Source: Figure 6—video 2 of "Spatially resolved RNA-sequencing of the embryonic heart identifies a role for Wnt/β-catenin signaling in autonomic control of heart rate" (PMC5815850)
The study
The authors map gene expression along the developing zebrafish heart and test what Wnt/β-catenin signalling in heart muscle, including the pacemaker cells, does for heart function. They block this signalling with an inducible TetON system that makes cardiomyocytes overexpress Axin1-YFP, an inhibitor of the pathway.

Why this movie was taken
It is the Axin1-YFP-positive example, paired with a movie of an mCherry-/YFP- sibling control (video 1). The embryo is 3 days post-fertilization and was treated with doxycycline and dexamethasone from 52 h post-fertilization to switch on Axin1-YFP. It is a single bright-field view of the heart in a living embryo, in agarose with tricaine at 28.5°C; no fluorescence is shown, so grey levels report only transmitted light. Lateral view, ventral to the left, anterior at the top. Recorded at 150 frames per second (about 6.7 ms per frame), with playback set to match. No scale bar or clock is given.

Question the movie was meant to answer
How does the heart beat, in rate and regularity, when Axin1 is overexpressed in heart muscle?

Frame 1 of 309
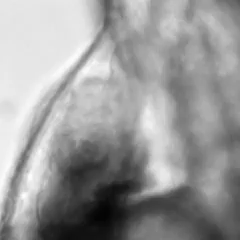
This is the two-chambered heart of a 3-day-old zebrafish embryo, suspended in its fluid-filled pericardial cavity. In the normal heart, pacemaker cardiomyocytes at the venous pole, where blood enters from over the yolk, depolarise spontaneously. Excitation spreads through the atrium, slows at the atrioventricular canal, then activates the ventricle, so blood moves in sequence toward the outflow tract. Here cardiomyocytes have been induced to make Axin1-YFP since 52 h. Axin1 is a scaffold of the complex that marks β-catenin for destruction, so Wnt/β-catenin output should be low in working muscle and pacemaker cells alike. The experiment asks whether these cells still set a normal, regular rhythm.

The thin ventral body wall encloses the cavity, and clear fluid separates it from the heart. The paler, anterior part of the heart is probably ventricle tapering toward the outflow tract. The dark mass behind it, against the yolk, is probably blood-filled atrium and inflow, since packed red cells absorb and scatter light, although overlap with yolk may add to the darkness. The heart has therefore formed and appears to hold blood, with no gross collapse. One frame cannot give the contraction phase, rate or regularity; those depend on the wall motion that follows.

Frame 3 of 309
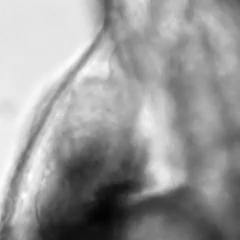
The heart is beating, and this interval catches part of a ventricular stroke while the neighbouring chamber refills. The blood-dense shading at the rear of the pale chamber, probably ventricle, thins and draws back toward the yolk, and the dorsal heart wall pulls away from the fluid behind it, so this chamber is narrowing. Further back, the thin ventral outline of the probable atrium settles outward toward the body wall. The body wall and dorsal tissues stay still, so the heart muscle itself is moving, not the whole embryo.

One chamber narrowing while the other widens fits ventricular ejection with atrial refilling. The chambers overlap in this view, though, and a chamber sliding or twisting past its neighbour could also shift the dark region. The stored frames cannot be 6.7 ms apart: the sibling control, described as beating at about 160 per minute, takes nine frames per beat, which puts them about 42 ms apart. This movement is then roughly a tenth of a beat. Axin1-expressing cardiomyocytes can evidently still contract, but rate and regularity need successive beats.

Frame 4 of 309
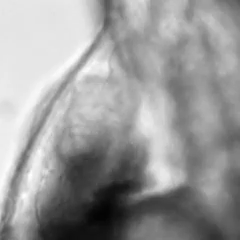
The same stroke is nearing its end. Over one stored frame, about 42 ms, the probable ventricle's dorsal flank narrows a little further and the blood-dense area draws back toward the yolk on its ventral side, its anterior limit sharpening from a blurred shade into a fairly distinct edge. Pale heart tissue now occupies the space in front of it, bounded by a rounded ventral wall, while the most anterior part of the heart near the outflow tract hardly moves.

The new edge is probably a chamber wall, perhaps near the atrioventricular junction, coming into view as blood leaves or overlapping tissue moves away. The ventral outline of the probable atrium stays full and still, so an atrial stroke is not pulling this border back, and the paling fits late ventricular ejection. One chamber rotating past the other remains possible. Calcium-triggered shortening of ventricular cardiomyocytes would drive such a movement, though no calcium signal is recorded here. Nothing yet bears on rhythm.

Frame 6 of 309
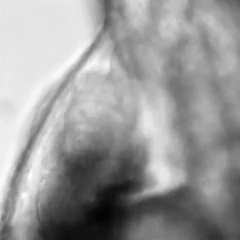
The heart passes through its quietest phase and then starts to refill the probable ventricle. Over these two stored frames, about 83 ms, the ventricle first reaches its narrowest with hardly any wall motion. Its dorsal flank then begins to widen, its rear greys slightly and the sharp border of the blood-dense region softens. Its anterior margin advances a little into the clear fluid, and the shaded band there fades. The rounded ventral bulge beside the dark border becomes less distinct.

Widening with darkening at the rear fits blood beginning to enter as ventricular muscle relaxes, though the heart twisting or a thicker, overlapping wall could look similar. The ventral outline of the probable atrium still lies full and has not moved, so this first filling comes either from ventricular recoil or from atrial muscle that starts contracting out of view. No individual blood cells can be followed. The movement is smaller than the earlier retreat and lies within one beat, leaving Axin1's effect on pacing untested.

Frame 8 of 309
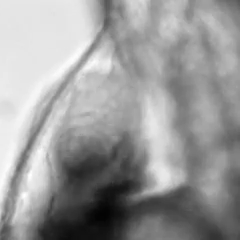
The posterior, probably atrial, chamber now contracts while the paler chamber, probably ventricle, completes its filling. Over two stored frames, about 83 ms, the ventricle's dorsal margin pushes into the fluid behind it, its ventral flank rounds out again, and its rear takes on a grey, curved front. The heart's ventral outline near the yolk meanwhile pulls sharply inward, opening a wider fluid gap beneath the body wall. In the intermediate frame the ventricle is already swollen while that outline is still starting to move.

Opposite changes in the two regions fit atrial systole emptying into a relaxed ventricle. The ventricle's head start means that its own relaxation, or atrial muscle contracting first out of view, may begin the filling. Twisting or overlap could still contribute, and blood crossing the atrioventricular canal is not resolved. An oblique dark line between the regions may be the canal wall. If this reading holds, Axin1-expressing atrial muscle still contracts quickly, but whether a ventricular beat follows each atrial beat remains to be seen.

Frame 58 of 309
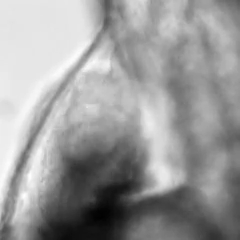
The heart is still beating in a repeating, coordinated pattern, and one cycle can now be followed. The probable ventricle rounds out behind a dark, curved blood front as the probable atrium draws inward from the ventral body wall. That shading then retreats, the ventricle pales and its dorsal flank narrows, which fits ejection while the atrium refills. At the current moment grey shading is advancing again and the dorsal flank has already widened, while the atrium's ventral outline has barely left its full position. The next filling has therefore begun, with the visible atrial pull about to follow. A ventricular stroke after an atrial one suggests atrioventricular conduction works in this beat despite Axin1-YFP.

The heart also returns almost exactly to its earlier filled shape, with no obvious dilation or loss of movement, but one cycle cannot establish regularity.

A beat spans a little over seven stored frames. If these are about 42 ms apart, as the sibling's stated 160 beats per minute implies, it lasts about 0.3 s, close to 195 beats per minute, faster than that sibling.

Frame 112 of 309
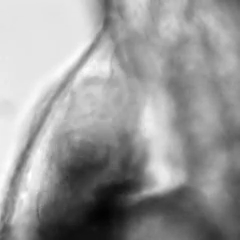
The heart still beats in the same sequence many cycles later, so coordination between the chambers has persisted in this Axin1-expressing heart. In this cycle the probable ventricle first narrows, then rests pale and nearly still for about two frames while the probable atrium lies full. A smooth, blood-dense front then enters the ventricle's rear and its dorsal flank swells, and the atrium pulls sharply away from the ventral body wall. By the current moment the atrium's ventral outline has moved back out. The ventricle's anterior margin has withdrawn from the outflow side and its flank is narrowing, suggesting that it is shortening and ejecting blood.

The atrium's inward pull takes only one or two frames, while ventricular narrowing takes about three. Rapid calcium-triggered shortening would explain the quick atrial stroke, and pacemaker cells drifting back to threshold would set when the next one comes. At this frame spacing, atrioventricular delay cannot be measured from a single beat. Stroke size looks unchanged, with no sign of progressive failure. Regularity still needs successive beat intervals.

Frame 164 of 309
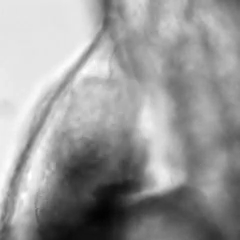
The heart is still pumping in the same coordinated order, and in this cycle the probable ventricle fills in one rapid pulse close to the atrial stroke. For about three frames the ventricle stays narrow and pale with little wall motion, while the probable atrium lies full beneath the ventral body wall. The ventricle's dorsal flank then swells into the fluid behind it, already largely widened as the atrium starts its sharp pull inward and opens the ventral fluid gap. As the atrium's outline returns, that flank narrows again, which fits ejection and atrial refilling.

The long narrow phase could be a ventricle that is still contracted, so that filling waits for its relaxation, or one too stiff to fill until the atrium pushes. In normal larvae at this age, ventricular calcium falls as atrial calcium rises (PMC8771564), so relaxation and atrial contraction overlap, and this pattern need not reflect Axin1. The beat again spans about seven frames, and the chambers recover nearly the same shapes as before. No pause, dropped ventricular beat or weakening appears in this cycle.

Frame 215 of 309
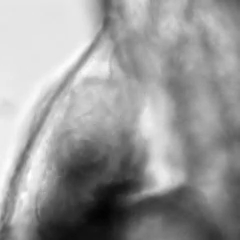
The heart still drives each ventricular stroke after an atrial one, and this cycle separates the two more clearly. The probable atrium stays full while the ventricle remains narrow and pale. A shaded, curved front then appears at the ventricle's rear as its dorsal flank widens, and one frame later the atrium's ventral wall is pulled inward while that flank is fully swollen. The flank is still wide as the atrial wall begins to return, and only by the current moment has it clearly narrowed. This lag fits slowed conduction through the atrioventricular canal, which in other hearts gives the ventricle time to fill, although passive recoil could contribute.

The beat again spans about seven frames, and the chambers return to nearly the shapes of the last note, with no sign of dilation or fluid build-up. The repeated cycle length favours a steady pacemaker in the sampled beats. It also remains shorter than the sibling's nine frames, so these beats show no slowing if both movies were stored at the same rate.

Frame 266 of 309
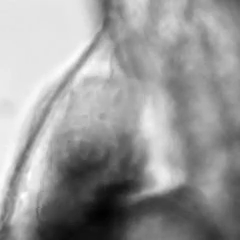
The heart keeps its steady chamber sequence late in the recording, with no sign of tiring. The probable ventricle stays narrow and pale for about three frames while the probable atrium lies full. Blood-dense shading then creeps forward at the ventricle's rear and its dorsal flank starts to widen before the atrium pulls sharply off the ventral body wall. The flank swells fully and the anterior margin advances toward the outflow side. By the current moment both margins are withdrawing and the atrium's outline is moving back out, which fits ejection with atrial refilling.

The early creep may be inflow drawn by ventricular relaxation or the start of the atrial stroke. The current phase falls slightly before the matching point seven frames earlier, so a beat lasts a little over seven frames. The pacemaker still triggers a full atrial and ventricular response, and stroke size is unchanged. Axin1-YFP therefore does not visibly disrupt rhythm in the sampled beats. The sibling's longer beat, nine frames, suggests that this heart runs faster; altered pacemaker ion currents or weaker autonomic braking could do this, but neither is visible here.

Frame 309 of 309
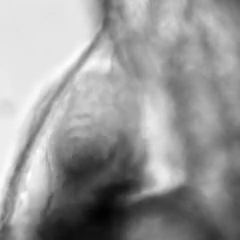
At the end of the recording the heart is still pairing each atrial stroke with ventricular filling, and the current moment catches that stroke near its peak. For the preceding frames the probable ventricle reaches its narrowest and rests pale for about three, while the probable atrium lies full; its rear then greys and its dorsal flank begins to widen. Within one frame a curved, blood-dense front advances, the flank swells to its maximum and the atrial outline starts inward. Now the ventral fluid gap is wide and the ventricle's anterior margin has moved toward the outflow tract. The flank has only just begun to narrow, so most of the ejection has yet to follow.

The phase of the last note recurs about 37 frames later, which is five beats at 7.3 to 7.4 frames each and favours steady pacemaker firing. Axin1-expressing muscle therefore sustains rhythm, conduction and contraction, with no visible dilation or fluid build-up. If both movies were stored at the same rate, this heart beats at about 196 per minute against 160 in the sibling: faster but still regular. Reduced parasympathetic braking of pacemaker cells is one possible cause, and ordinary variation between embryos is another.

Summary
The 3-day embryonic heart pumps by conducted excitation. In the normal heart, venous-pole pacemaker cells fire spontaneously, the atrium contracts, conduction slows at the atrioventricular canal, and the ventricle then ejects. This heart, induced to make the Wnt/β-catenin inhibitor Axin1-YFP from 52 h, keeps that order throughout. The probable ventricle rests narrow and pale for two to three frames while the probable atrium lies full. A blood-dense front then enters the ventricle's rear and its dorsal flank swells, the atrium pulls off the ventral body wall (frame 309 is near this peak), and ventricular narrowing follows as the atrium refills (frame 215).

Over the whole movie the heart makes about 42 beats, one every 7.34 stored frames. The stored frames cannot be 6.7 ms apart, because that would mean over 1,200 beats per minute. The sibling control, stated to beat at about 160 per minute, takes 8.99 frames per beat, so its file holds 24 frames per second. At that rate this movie lasts about 12.9 s and each beat about 0.31 s. Atrial and ventricular stroke sizes hold steady from start to end, with no progressive dilation or fluid build-up.

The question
Regularity is answered well for this one heart. All 42 atrial strokes are matched by 42 ventricular fillings, and the beat interval varies by under 1%, as in the sibling. There is no pause, skipped beat, alternation or fading. Frames 58, 112, 164, 215, 266 and 309 show the same atrial-then-ventricular order.

Rate is answered conditionally. If both movies were stored at the same speed, this heart beats at about 196 per minute against 160 in the sibling, roughly 22% faster. The likely answer is a faster but regular, sequential heartbeat. A published review reports that Axin1 overexpression raises heart rate in zebrafish embryos and that Wnt signalling tunes the pacemaker's response to parasympathetic input (PMC7914448). This pair of embryos agrees with that but cannot prove it, since one heart per group allows individual variation and the nerve input is not recorded.

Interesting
1. A faster heart with an undisturbed sequence suggests that Axin1 changes how often pacemaker cells fire, rather than the conduction path or the contractile muscle. Weaker parasympathetic braking is one explanation; a faster intrinsic pacemaker current is another. Confidence is moderate for the difference in this pair and low for its cause. Counting beats in many embryos before and after a muscarinic agonist or blocker would separate them.

2. The ventricle fills in one rapid pulse, about 60 ms long, and its dorsal flank begins to swell roughly 20–25 ms before the atrium's ventral wall visibly moves (averaged over all beats). Ventricular relaxation may begin the filling, or atrial muscle may contract first out of view. The sibling's ventricle also appears to stay narrow before filling abruptly, so this need not be an Axin1 effect. Confidence is moderate, because the chambers overlap. Tracking red cells and chamber volumes by light-sheet in both genotypes would test it.

3. Atrial recoil leads ventricular narrowing by about 40 ms (visible around frame 215), suggesting that delay at the atrioventricular canal survives. In other work, endocardial Wnt signals help pattern zebrafish canal muscle, and the delay is already present from 36 h (PMC8558220), so Axin1 made after 52 h may act too late to abolish it. Confidence is low, since wall motion is only a proxy for activation. Optical mapping of voltage or calcium would measure it.

